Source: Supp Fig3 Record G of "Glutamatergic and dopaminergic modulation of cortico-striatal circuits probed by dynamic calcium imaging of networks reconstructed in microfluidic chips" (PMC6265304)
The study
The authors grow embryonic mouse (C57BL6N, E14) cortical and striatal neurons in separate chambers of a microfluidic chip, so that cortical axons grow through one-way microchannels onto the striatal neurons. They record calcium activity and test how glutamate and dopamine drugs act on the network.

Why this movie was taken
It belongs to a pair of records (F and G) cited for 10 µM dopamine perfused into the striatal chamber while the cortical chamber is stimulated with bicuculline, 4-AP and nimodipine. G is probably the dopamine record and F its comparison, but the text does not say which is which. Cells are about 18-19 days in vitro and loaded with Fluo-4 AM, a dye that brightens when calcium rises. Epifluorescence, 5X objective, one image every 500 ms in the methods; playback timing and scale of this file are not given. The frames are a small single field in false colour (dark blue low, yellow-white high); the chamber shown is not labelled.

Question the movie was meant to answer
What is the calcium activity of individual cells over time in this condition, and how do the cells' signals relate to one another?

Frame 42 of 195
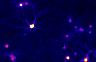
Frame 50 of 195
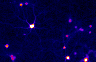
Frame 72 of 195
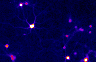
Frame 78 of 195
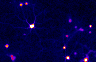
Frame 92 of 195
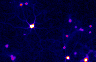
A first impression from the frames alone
A late follower switches to firing near burst onset and stays there. In bursts 2-4 this soma is still low in the onset frames (42, 72-73, 93-95) and lights up about 1.5-2 s after onset. From burst 5 it is bright at 109, 134, 156 and 179, within about 0.5 s of onset. The switch comes after both a short pause (burst 5) and a long one (burst 6), so rest time alone does not explain it. Its clearance slows over the same part of the record, so one change, such as less potassium current or stronger excitatory input, could cause both earlier and longer firing (inference). Relocation of the burst initiation site would explain only the timing.

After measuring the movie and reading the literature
One neuron escapes delayed firing after dopamine
After dopamine, six of seven active cells in this field answer network bursts more weakly at onset than before, and one of those six abruptly goes from answering about 1.3-2.1 seconds late in four bursts to answering at once in the next four, though one neighbour made a similar late-to-early shift without any dopamine.

What cannot be tested comes first: this field has no sham or D2-blocker record and no electrophysiology, so neither dopamine nor any channel or synapse can be shown to cause the change. It is one cell and one switch.

The switch is real. In the record after dopamine, soma S joins 4 of 4 bursts late (2.7-4.2 frames, about 1.3-2.1 s) and then 4 of 4 within half a frame, with no overlap. Unclipped edge pixels agree, as does S's neurite in the third and fourth bursts.

Record F shows the same field before dopamine. There S answered at onset in all 12 bursts, in a graded way. With grey scales matched on silent cells, 6 of 7 active cells start more weakly in the first four bursts of G than in F, and background onset is about halved. In the last four bursts S alone rises, from 5 to 56 grey levels against 22 in F; 0 of the other 5 returns. So S escapes a weak-onset state the others keep, and overshoots. Simple wash-out, or a stronger drive to the whole field, would have lifted the others too.

Several measurements cut against a dopamine-specific story. A neighbour, A, moved from 1.2-2.4 frames late to 0.3-0.6 in F, without dopamine. Two cluster spots had already weakened late in F. Lags drift in many cells of H, I and B, though data quality there is poorer. Among 4 testable other movies, none has a second switch as clean.

I infer that S's own responsiveness rose. The end of its response follows burst end in 8 of 8 bursts and only the start moved, and its resting level crept up. A leads bursts on both sides of the switch (3 of 4 each), which argues against a moved local starting point, but the cortical chamber is out of view. Process pixels suggest input came on time in only 2 of the 4 late bursts. Potassium current, synaptic gain and inhibition remain open; the model channel latency of about 20 ms is far too short by itself.

The reader's link to slow clearance fails: slowing is gradual, begins before the switch and occurs in C, which never switched.

The paper states that D2 activation delayed and desynchronised striatal responses, and Fig. 4 plots only population ratios. What is left as new is one cell's abrupt escape: a modest new case of known latency variability.

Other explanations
1. Ordinary drift of recruitment timing, no drug needed (about 30%, overlapping the main reading). For: A in F; graded drifts in H, I and B. Against: S's step is the only one with a gap over 2 frames.
2. Waning of dopamine or of a perfusion transient (about 10%). Against: 0 of the other 5 suppressed cells recover and background stays low.
3. Moved initiation site or new cortical motif (about 10%). For: leader-dependent patterns are published (PMC3704672). Against: A leads 3 of 4 late-S and 3 of 4 early-S bursts; C's lag is steady; S stays early in burst 7 when A is silent. The cortical chamber is not in view, so this is not closed.
4. Release from local inhibition (about 10%). S early with B late at 109 and 134 fits; both early at 179 does not. Not testable.
5. One change causing both early firing and slow clearance, as the reader proposed (about 10%). Against: gradual slowing from burst 3, and in C too.
6. Clipping, codec or focus artefact (under 3%): unclipped pixels agree.
7. Rest time (under 5%): intervals 26, 29, 22, then 16, 25, 22, 23 frames do not predict lag.

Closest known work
PMC6265304 (source, opened) is nearest: delay and desynchrony under D2 activation as a population effect; left as new is only one cell's abrupt, cell-specific return to onset firing during the dopamine record. PMC4403293 (opened at passages): compartmented cortico-striatal culture, striatal cells with delayed spike from A-type potassium current; no burst-to-burst change, no dopamine test seen. PMC4264637 (opened at passages, model): slow potassium channel and intrinsic plasticity in MSNs; its quoted 20 ms latency is far shorter than 1.3-2.1 s. PMC3704672 (opened): activation order depends on the leading neuron in cortical cultures; here one follower moves while the leader stays. PMC1800351 (opened at passages): spontaneous drift in cultures is as large as induced change; no single-cell latency switch. PMC8773425 (opening of abstract only): quinpirole lowers firing of striatal neurons.

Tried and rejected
Clipping. Duplicate frames. Rest interval and moved leader. Field-wide recovery or stronger field-wide input (0 of 5 other suppressed cells). Clearance as independent support. A 1 s frame time. My first reading, that S merely recovers its earlier response, was narrowed: it overshoots 2.5-fold. The claim that input arrives on time in all late bursts was dropped: 2 of 4 only. Burst detection on H and I missed many bursts in a check and was redone; those files are block-compressed (palette error 5-6), so their drifts are weak evidence. F has a whole-field glow and blur at frames 189-192, like a handling event; masked in a check, and the burst at 183 was left out in a check. D and D2 already weaken from frame 167 of F, before that event, so not all weakening can be put down to dopamine.

